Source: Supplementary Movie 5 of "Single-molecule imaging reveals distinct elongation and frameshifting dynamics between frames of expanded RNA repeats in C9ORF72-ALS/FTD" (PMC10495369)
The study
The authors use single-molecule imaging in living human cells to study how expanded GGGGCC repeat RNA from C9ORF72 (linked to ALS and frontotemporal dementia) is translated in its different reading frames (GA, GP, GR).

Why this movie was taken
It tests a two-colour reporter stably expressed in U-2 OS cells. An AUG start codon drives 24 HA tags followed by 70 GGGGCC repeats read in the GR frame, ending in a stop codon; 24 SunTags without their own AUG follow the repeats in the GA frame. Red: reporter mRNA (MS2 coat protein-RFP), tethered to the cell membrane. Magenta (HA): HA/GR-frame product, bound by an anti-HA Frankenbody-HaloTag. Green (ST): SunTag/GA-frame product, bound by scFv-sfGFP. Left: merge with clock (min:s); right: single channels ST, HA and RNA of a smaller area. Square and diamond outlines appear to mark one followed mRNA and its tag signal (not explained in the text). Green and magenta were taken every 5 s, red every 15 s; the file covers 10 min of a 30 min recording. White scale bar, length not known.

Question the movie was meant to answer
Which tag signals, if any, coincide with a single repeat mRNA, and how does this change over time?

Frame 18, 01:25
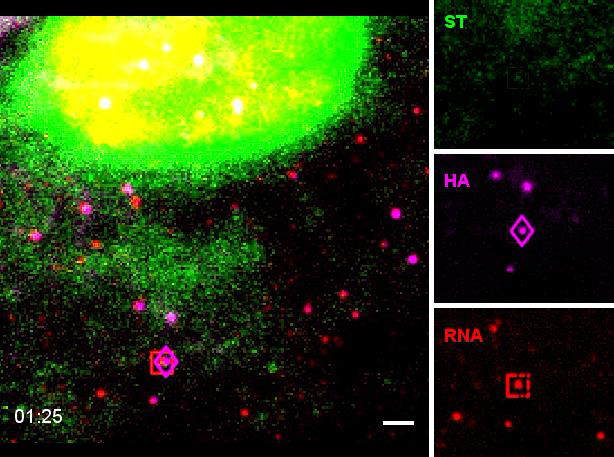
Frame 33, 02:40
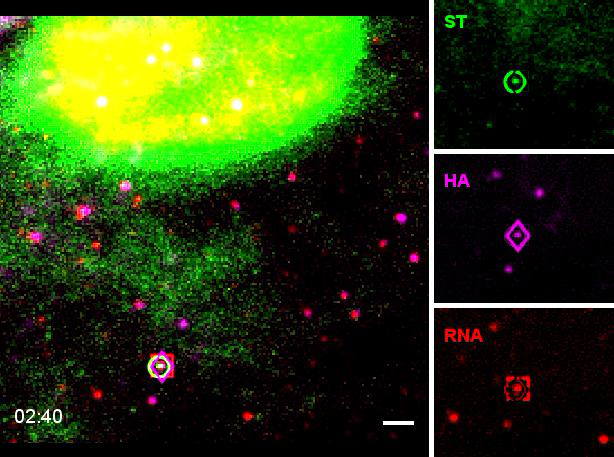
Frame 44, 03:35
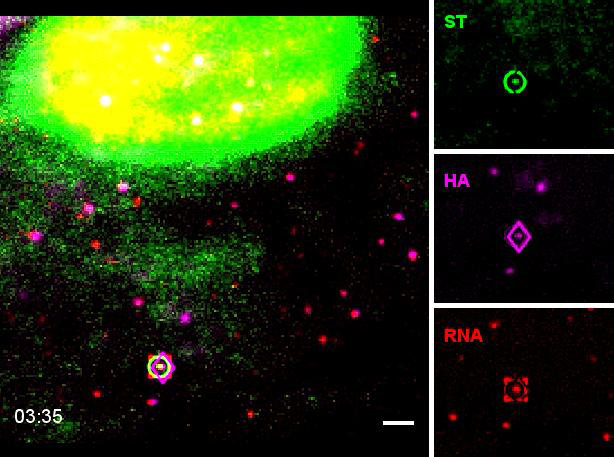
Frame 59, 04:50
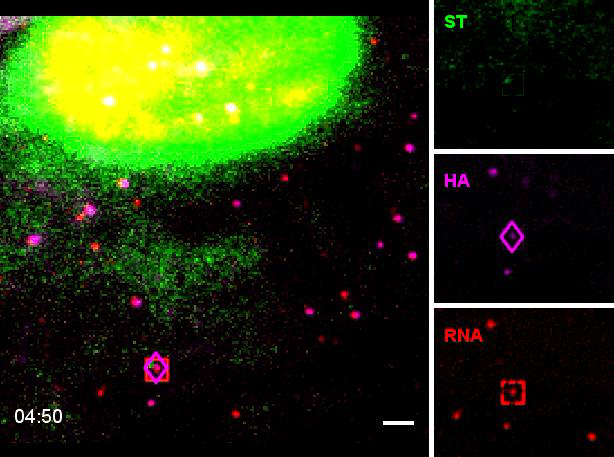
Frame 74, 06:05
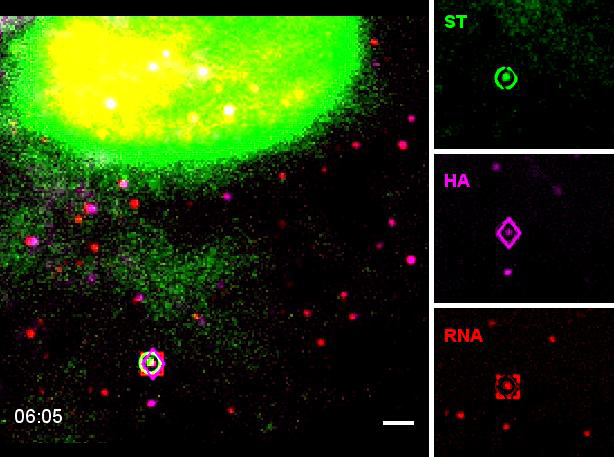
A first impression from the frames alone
One discrete GA-frame bout: fast rise, long plateau, one-step loss. SunTag is absent at 01:25, distinct by 01:30, rises for about a minute, is held with fluctuations for more than four minutes, and is almost gone between 07:05 and 07:10 while RNA and HA remain. The one-step loss suggests one or very few GA chains. The plateau is much longer than the rise, which is odd for a single steadily elongating ribosome. It suggests (inference) a ribosome that exposes most tags and then lingers before or at termination, or a small convoy that leaves almost together after colliding behind a stalled leader.

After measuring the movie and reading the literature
Out-of-frame protein stays on one RNA, then vanishes
On the one repeat RNA followed in this movie, the out-of-frame (GA) protein signal appeared mostly within about 15 seconds, stayed for more than five minutes and was lost within five seconds while the RNA and its in-frame signal remained; why it stayed and left was not tested.

What does the green GA-frame signal on one tethered repeat mRNA say about ribosomes that shifted frame? First the limits: this is one bout on one mRNA, in display values. The tests that would settle the cause (intensity calibration, raw counts, harringtonine during a bout, other GR-to-GA mRNAs) could not be run.

The observation holds. Apart from one frame at 01:20, SunTag at the mRNA is within the range of control positions until 01:25; by 01:40 it is at about 80% of its later level, creeps up until about 02:35 and stays until 07:05. Within the next 5 s it loses 87% and never returns. RNA and HA remain. The spot travels with RNA and HA through a sudden displacement, and the dimming at 04:50-05:05 goes with that movement. The marker rings do not explain it. Clipping hides small upward steps.

With no repeats (Movie 3), SunTag at 138 HA-spot samples equals random positions. In the GA reporter (Movie 1) the largest final single-frame drop is at least 0.55 of the level in 12 of 15 scorable bouts, at least 0.8 in 6. A rise, plateau and abrupt loss is the single-ribosome picture of Yan et al. 2016, and the paper's Fig. 2e plots a frameshift bout with abrupt loss. The bout with step loss is therefore not new.

The proportions are less ordinary. At 3.6 amino acids per second the array should take about 160 s and the remainder perhaps 80 s. Here ramps of 15-90 s fit and 160 s fits poorly, and the bout lasts about 5.6 min. But the case for a pause is weak: a Movie 1 bout of similar length (5.6 min) has a slow rise, and 15 of 20 Movie 1 rises take 40-95 s against 15 s here. The fast rise speaks against both explanations offered by the first reader, since packed ribosomes also need array-transit time. It would suit a ready-made product that docks and leaves, yet none is seen arriving and free spots are dimmer. In the RAN control one SunTag spot stays on an mRNA for 15 min, cause unknown.

I favour one or very few frameshifted ribosomes staying before release (45%), docking next (22%); a true pause stands at about 25%. The authors report transient frameshift signals and, asked for timing, gave only time fractions. The images of Supplementary Figs 2 and 4 were not opened. A new case of a known kind.

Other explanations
1) Pre-made tagged product docks on the translating mRNA and leaves: about 22%. FOR: near-step rise, long hold, step loss, no RNA increase; a SunTag object sits on one mRNA for 15 min in the RAN control (cause unknown). AGAINST: no approaching spot at 5 s sampling; detected free ST puncta are dimmer (median 669, max 3333, site about 5300). Not tested: docking frequency, since the no-repeat line shows no SunTag to dock.
2) Convoy behind a stalled leader, released together: about 12%. FOR: site is about 1.6 times the maximum and about 2.5 times the usual value (about 2000) of the brightest recurrent free punctum, uncalibrated. AGAINST: frameshifting is rare (10.6% of events), simultaneous release is demanding, the fast rise is unexplained.
3) Ordinary single-ribosome transit, slow but without a discrete pause: about 13%. FOR: about 870 aa in 340 s is about 2.5 aa/s; 5.6 min bouts occur in Movie 1. AGAINST: slow transit predicts a slower ramp.
4) Cap-independent (RAN) GA initiation on the same mRNA: about 5%. HA co-presence does not prove the same ribosome; SunTag-only events are 3.9% against 10.6%.
5) Artefact (ring, bleaching, focus, second mRNA): about 3%. Ring and bleaching rejected; a second mRNA is disfavoured (no RNA step up, HA not lost) but the RNA panel is clipped.

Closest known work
Nearest, opened: PMC4889334 (Yan et al., Cell 2016). On Emi1 5'UTR_long mRNAs SunTag appears abruptly, increases, plateaus and is abruptly lost after 6-8 min, explained by a single ribosome, plateau equal to one mature protein; about 5-10% of mRNAs keep signal 15 min after harringtonine. Same: the whole bout shape on a tethered mRNA. Differs: in-frame, no repeats, and Kif18b coding sequence after the array can account for the plateau. Left as new: only that one frameshift-frame bout shows this form, with a rise faster and a hold longer than the paper's own rate predicts.
PMC10495369 (source, opened): frameshift bout with abrupt loss in Fig. 2e.
PMC12436648 (ZNF598 at collided ribosomes; abstract only): collisions on RQC reporter mRNAs; no frameshift bout in the abstract.
A single-RNA paper on bursts of translational frameshifting was searched by title and not found here, so novelty against it is untested.

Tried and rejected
Two bouts rather than one (drop at 04:50): disfavoured, shared motion and RNA dimming. Ring overlay: rejected. Chance overlap: rejected by co-motion. Photobleaching: rejected for an 87% one-interval loss. Black level making a slow ramp look fast: a linear cut cannot create the kink; gamma is unknown. Ribosome counting: failed, no calibration. Step fitting: the looser penalty mostly found the motion dip; the stricter one gave two levels (4634, 5535) and one terminal drop. HA fall during the bout: not robust (rank 0.09). My early view that synthesis cannot explain the rise: weakened, since ramps up to about 90 s fit nearly as well. Square onsets in Movie 1 as replicates: not accepted for the 3 inspected (RNA appeared or rearranged, or crowded); the fourth was not inspected.

